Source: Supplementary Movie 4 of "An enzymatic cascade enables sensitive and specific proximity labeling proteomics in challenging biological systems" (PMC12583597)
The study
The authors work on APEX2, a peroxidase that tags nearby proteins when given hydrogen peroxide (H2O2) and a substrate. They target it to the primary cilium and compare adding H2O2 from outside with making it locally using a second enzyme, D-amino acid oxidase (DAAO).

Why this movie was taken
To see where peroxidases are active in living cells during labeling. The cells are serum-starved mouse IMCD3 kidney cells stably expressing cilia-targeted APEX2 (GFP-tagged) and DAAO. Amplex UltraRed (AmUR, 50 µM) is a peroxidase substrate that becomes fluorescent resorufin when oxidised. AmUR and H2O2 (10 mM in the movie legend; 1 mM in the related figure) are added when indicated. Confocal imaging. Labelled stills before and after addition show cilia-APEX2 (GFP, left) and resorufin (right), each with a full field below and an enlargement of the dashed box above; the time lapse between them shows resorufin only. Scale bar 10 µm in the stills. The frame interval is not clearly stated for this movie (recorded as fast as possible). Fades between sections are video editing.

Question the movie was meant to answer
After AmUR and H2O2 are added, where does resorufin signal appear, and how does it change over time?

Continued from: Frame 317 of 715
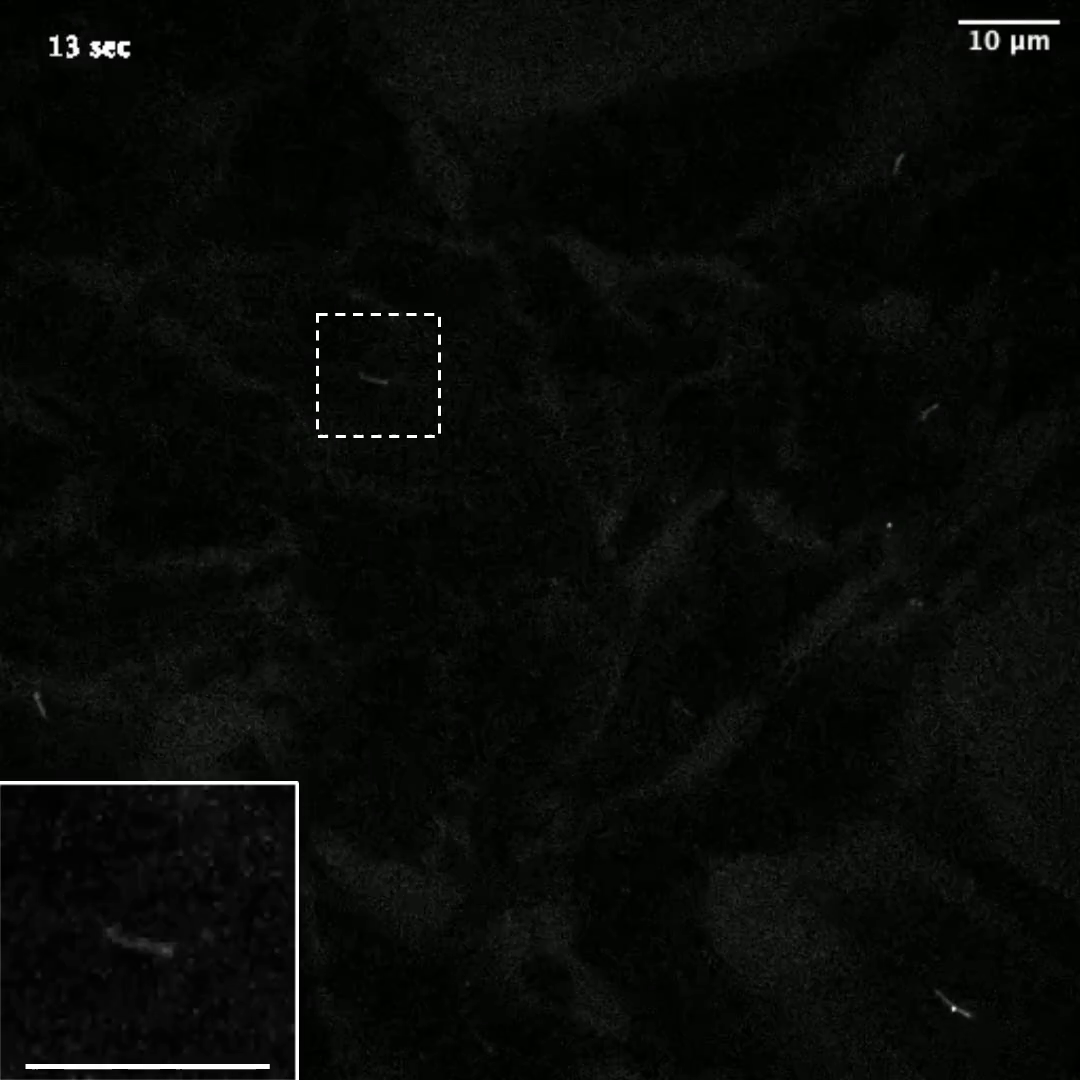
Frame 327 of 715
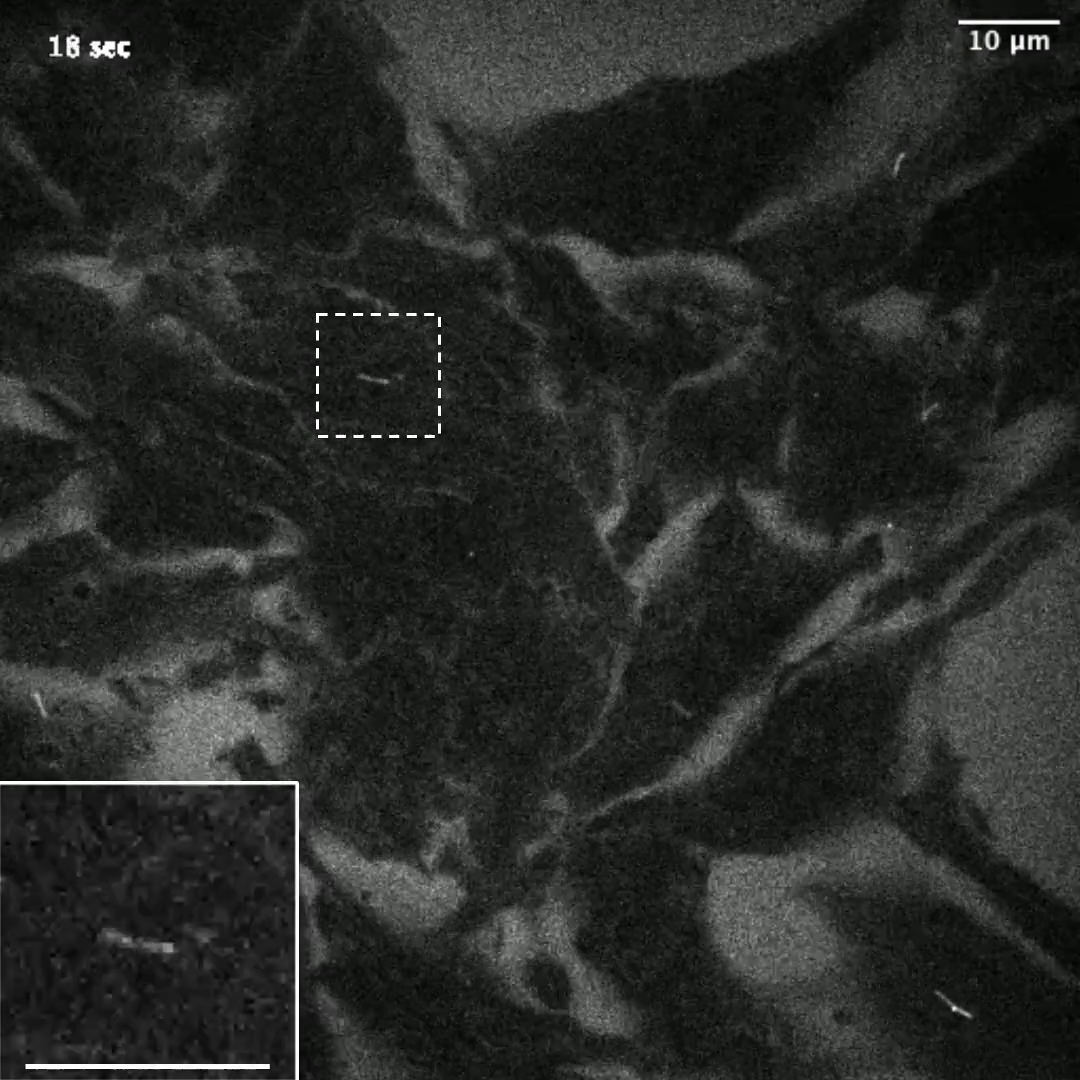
Resorufin is now building up quickly, both in the spaces around dark, cell-shaped areas and at the cilia. The spaces brighten about fivefold from 13 to 18 sec, with steps that grow through the interval.

The fluorescent regions are smooth and sharply bounded, taper into thin strips between dark bodies, and show little sign of organelles. This supports dye-containing medium between cells that partly exclude it. The cell areas rise as well, to roughly two fifths of the spaces, from dye entry, internal oxidation or out-of-focus light.

Most cilia roughly double their contrast over the surroundings, and the lower-right one gains by about half, while the isolated point stays level. The gain continues now that the background is well above black, so it is not a display threshold effect; GFP bleed-through alone does not explain it, and APEX2 turnover is likely. A few pinpoint spots without a GFP counterpart also emerge over cell bodies, possibly vesicles holding dye or sites of endogenous peroxidase.

The diffuse brightening does not spread outward from cilia, so cilia-APEX2 is probably not its main source. In the companion movie, with D-Met in place of H2O2, the medium stayed dark for about a minute after the same dye, so resorufin already in the reagent is unlikely to be the whole answer; oxidation driven by the added H2O2 fits better.

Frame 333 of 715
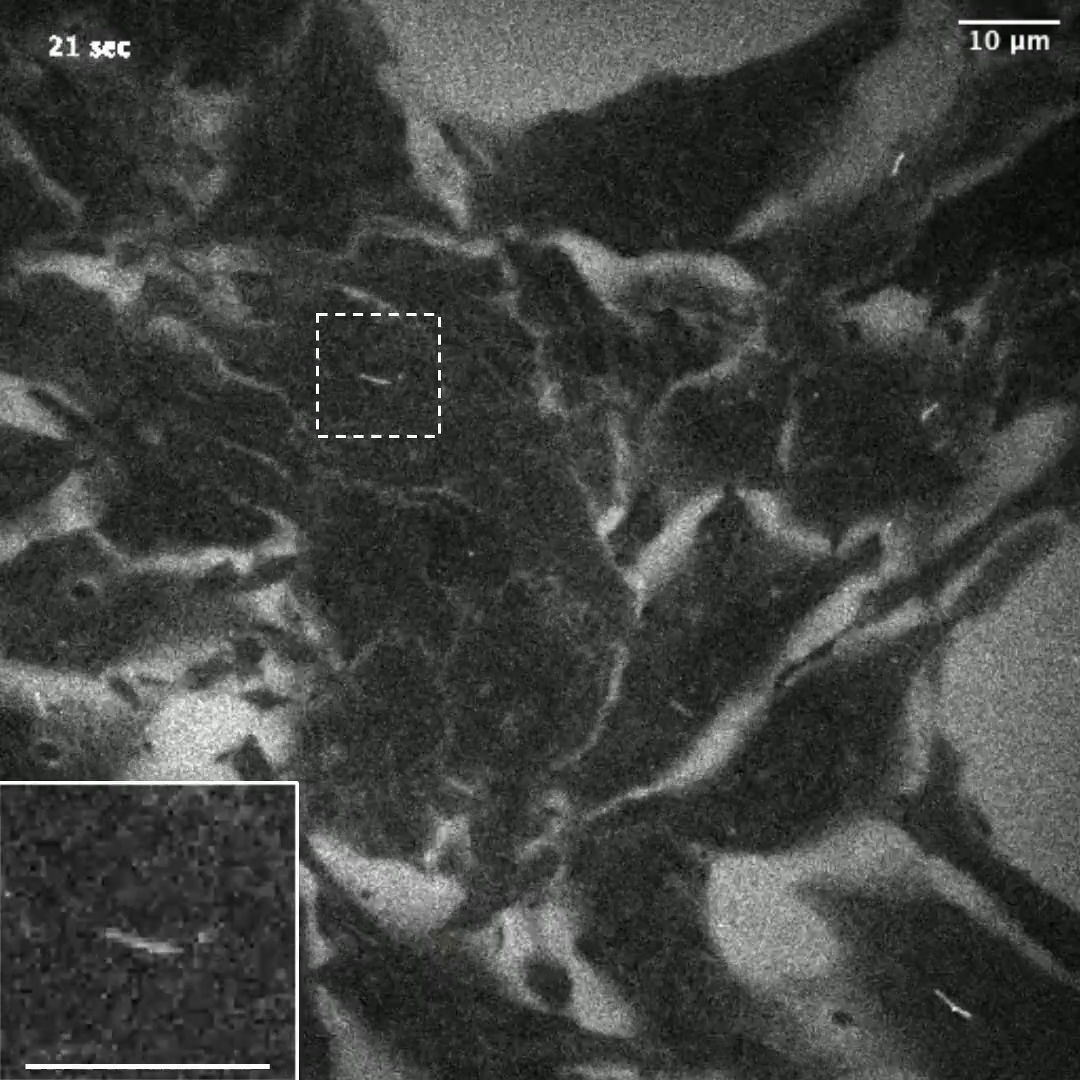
Resorufin keeps rising in every compartment. The presumed medium-filled spaces and grooves brighten by about 60 percent from 18 to 21 sec with their boundaries fixed. Thin, wavy lines within the central dark area also become clearer. They resemble cell borders, as if dye is outlining narrow clefts or membrane folds between neighbours, which strengthens the extracellular reading. The cell areas brighten by much the same factor and so keep a little under half the signal of the spaces, except for a darker cell toward the upper right. Dye entry, internal oxidation and out-of-focus light could each contribute.

Cilia-APEX2 also continues to gain product: the boxed, upper-right, right and lower-right rods all increase their contrast over the brightening background, the right one most. The far-left cilium brightens too, but its surroundings nearly double, so its contrast does not improve. A faint spot beyond the boxed rod recurs and could be an in-focus piece of a bent cilium or a separate vesicle; pinpoint spots in other cells, which have no GFP counterpart, brighten as well.

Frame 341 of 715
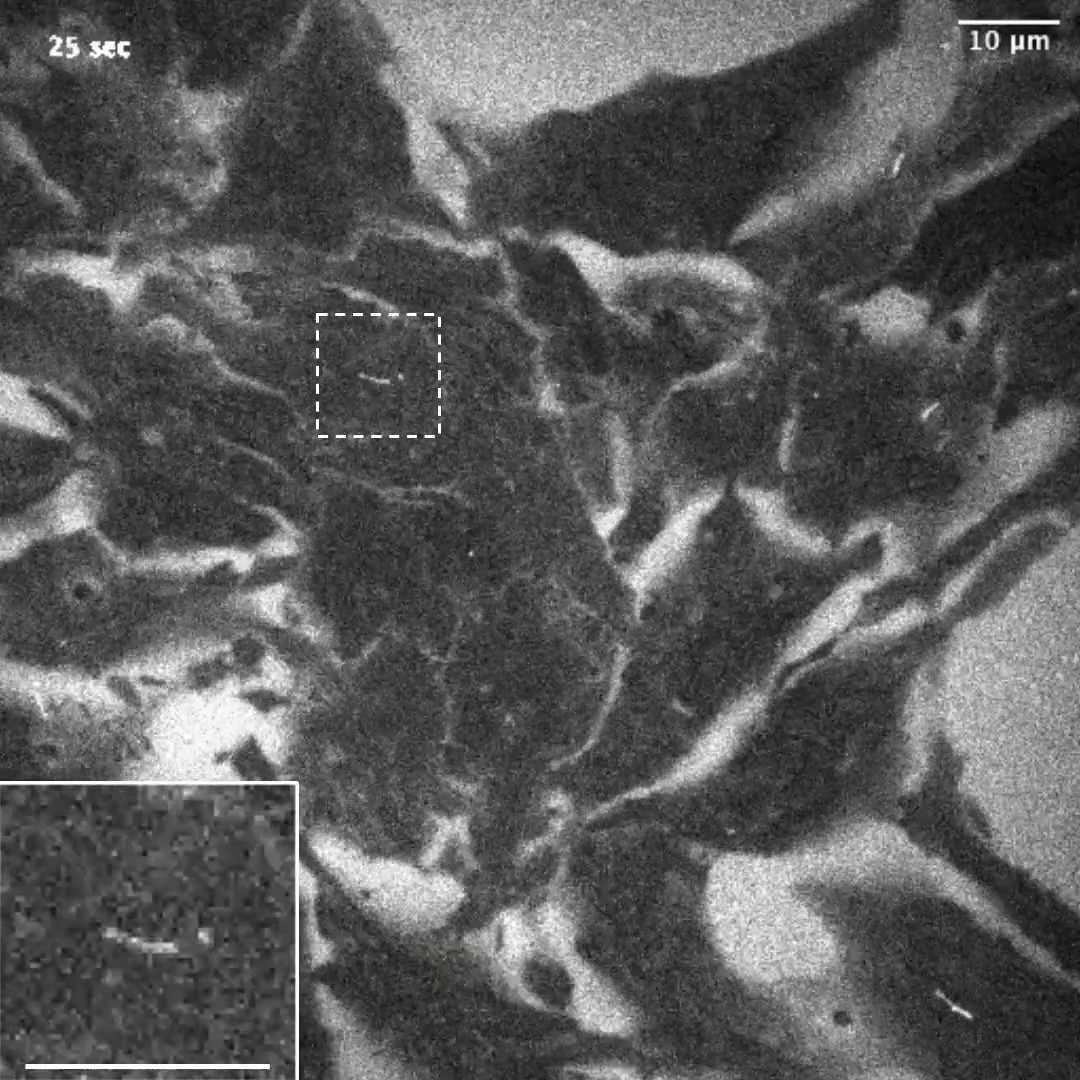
Resorufin keeps accumulating in spaces, cells and cilia alike. From 21 to 25 sec the small pockets and the wide open spaces gain similar amounts. The enclosed pocket at the lower right outshines the open area beside it, and one at the lower left is nearly saturated, but this lead was already present when the haze first took shape and has not widened. Dye or oxidant reaching those places earlier, product trapped near cell surfaces, uneven illumination or the depth of fluid sampled could all maintain it.

The cell interiors also become greyer, and the thin border-like lines sharpen. Some dye or product is probably entering or forming in cells, although out-of-focus light would look similar. Pinpoint spots without GFP counterparts become distinct over several cells, including the one carrying the right-hand cilium; these may be endogenous peroxidase sites or vesicles that concentrate dye.

Cilia-APEX2 continues to gain: every rod measured stands further above its surroundings than at 21 sec, including those whose surroundings rise most. The spot beyond the boxed rod is more distinct and holds its place, which makes noise unlikely but does not identify it as product.

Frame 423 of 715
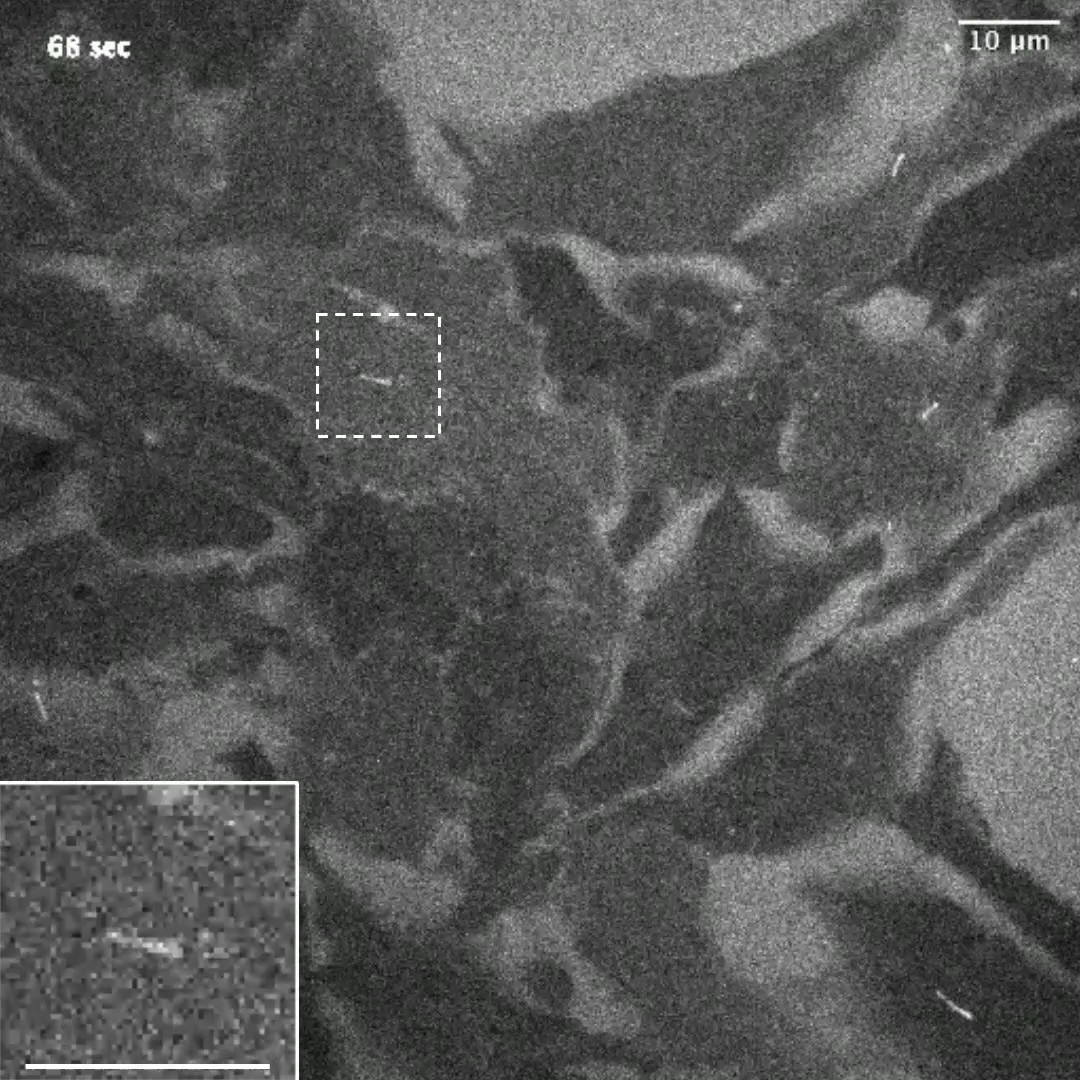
Resorufin outside the cells passes its peak while the cells are still filling. The lower-left pocket peaks first, at about 31 sec, the lower-right pocket at about 36 sec and the open spaces at about 40 to 44 sec; most cells peak later, at about 40 to 56 sec and at roughly half the brightness. That order suggests dye or product moving from medium into cells, though slower oxidation inside them would also lag. By 68 sec the open spaces have lost about a third of their peak signal and the lower-left pocket more than half, but the cell with the boxed cilium only about 15 percent. The clock and scale bar stay bright, so this is not a fade.

The loss may come from diffusion, bleaching, or oxidation of resorufin itself; resorufin bleaches under continuous light and can be oxidised further by peroxidase [PMC7954804]. The cell with the boxed cilium stays greyer than its sharply bordered dark neighbours as the pockets dim, so out-of-focus light is a poor explanation for its signal; entry or internal oxidation, differing between cells, fits better.

The ciliary rods peak at about 30 to 45 sec and then keep most of their contrast, while the pinpoint spots in cells peak in the same period and fade. Sustained ciliary signal is expected if APEX2 keeps making product or the product binds there.

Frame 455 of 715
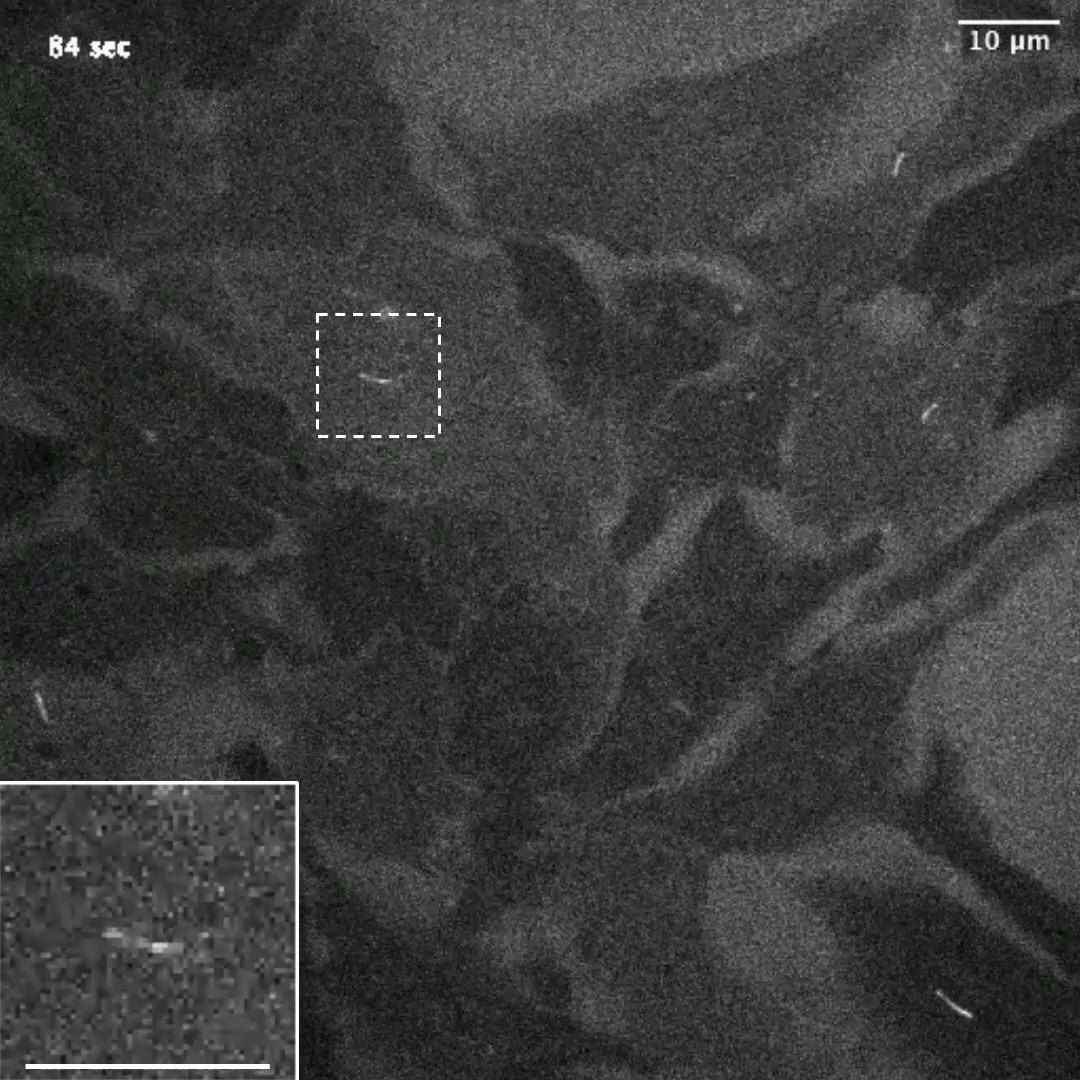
Resorufin is now being lost faster from the medium than from the cells. From 68 to 84 sec the open spaces and the small pockets dim by nearly the same proportion, a little under two fifths, while their outlines stay put and the clock stays bright. Pockets at the lower left therefore nearly merge with the cells around them. A loss this even across spaces fits dilution of the dose, bleaching or further oxidation acting over the whole field.

The cells dim less, by about a quarter to a third. The cell with the boxed cilium loses only about a quarter and stays greyer than its dark neighbours, which suggests that what entered or formed there leaves slowly or is partly replaced.

The cilia largely escape this decline. The boxed, upper-right, far-left and lower-right rods keep about nine tenths or more of their contrast over falling surroundings; the right and central ones lose more. Because these rods were several times weaker before addition, steady GFP bleed-through does not account for them. Product held in the cilium, or APEX2 replacing what is lost, fits better.

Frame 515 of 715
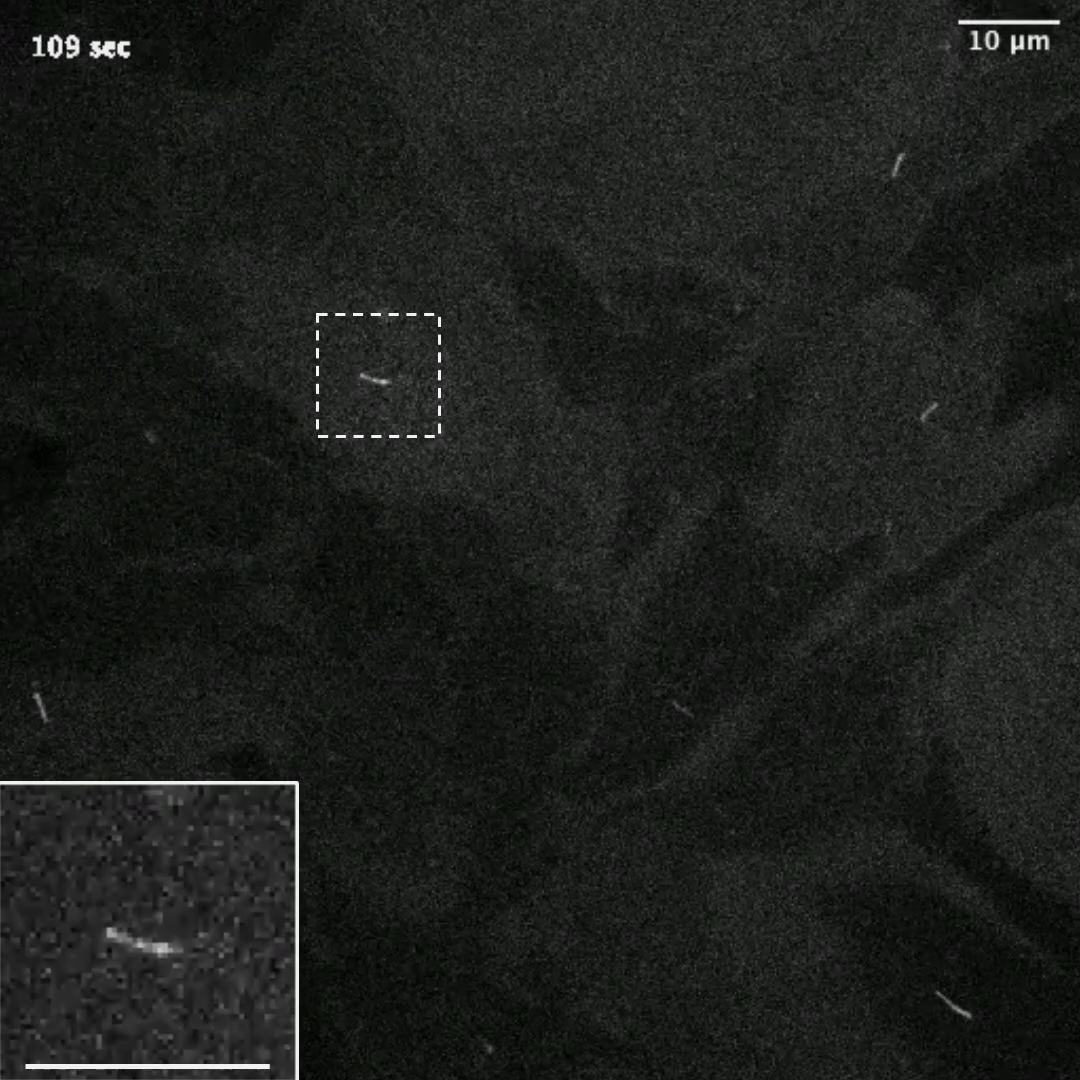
Fluorescent resorufin is now being lost faster than it is replaced in medium and cells, and the field falls to about a quarter of its peak. From 84 to 109 sec the presumed medium-filled spaces lose more than half of what remained, with their borders fixed, and narrow grooves fade into their neighbours. The clock then stays at 109 sec, and the slight last dimming is shared by the scale bar, so it is only the video fade.

The cell with the boxed cilium loses just over a third. It now slightly exceeds the upper open space, and it remains above its dark neighbours. It has therefore lost signal more slowly, which suggests retention or continued production inside it.

The cilia behave differently again. The boxed rod holds its brightness while its surroundings fall, so it stands out more than at 84 sec; the upper-right and far-left rods keep their contrast, and the others lose only a little. Loss of focus or illumination is therefore not the cause of the wider decline. Dilution, bleaching and further oxidation remain possible, as does inactivation of peroxidases by excess H2O2. The rods stand several times above their level before addition, so retained or continuing APEX2 product is the likeliest source.

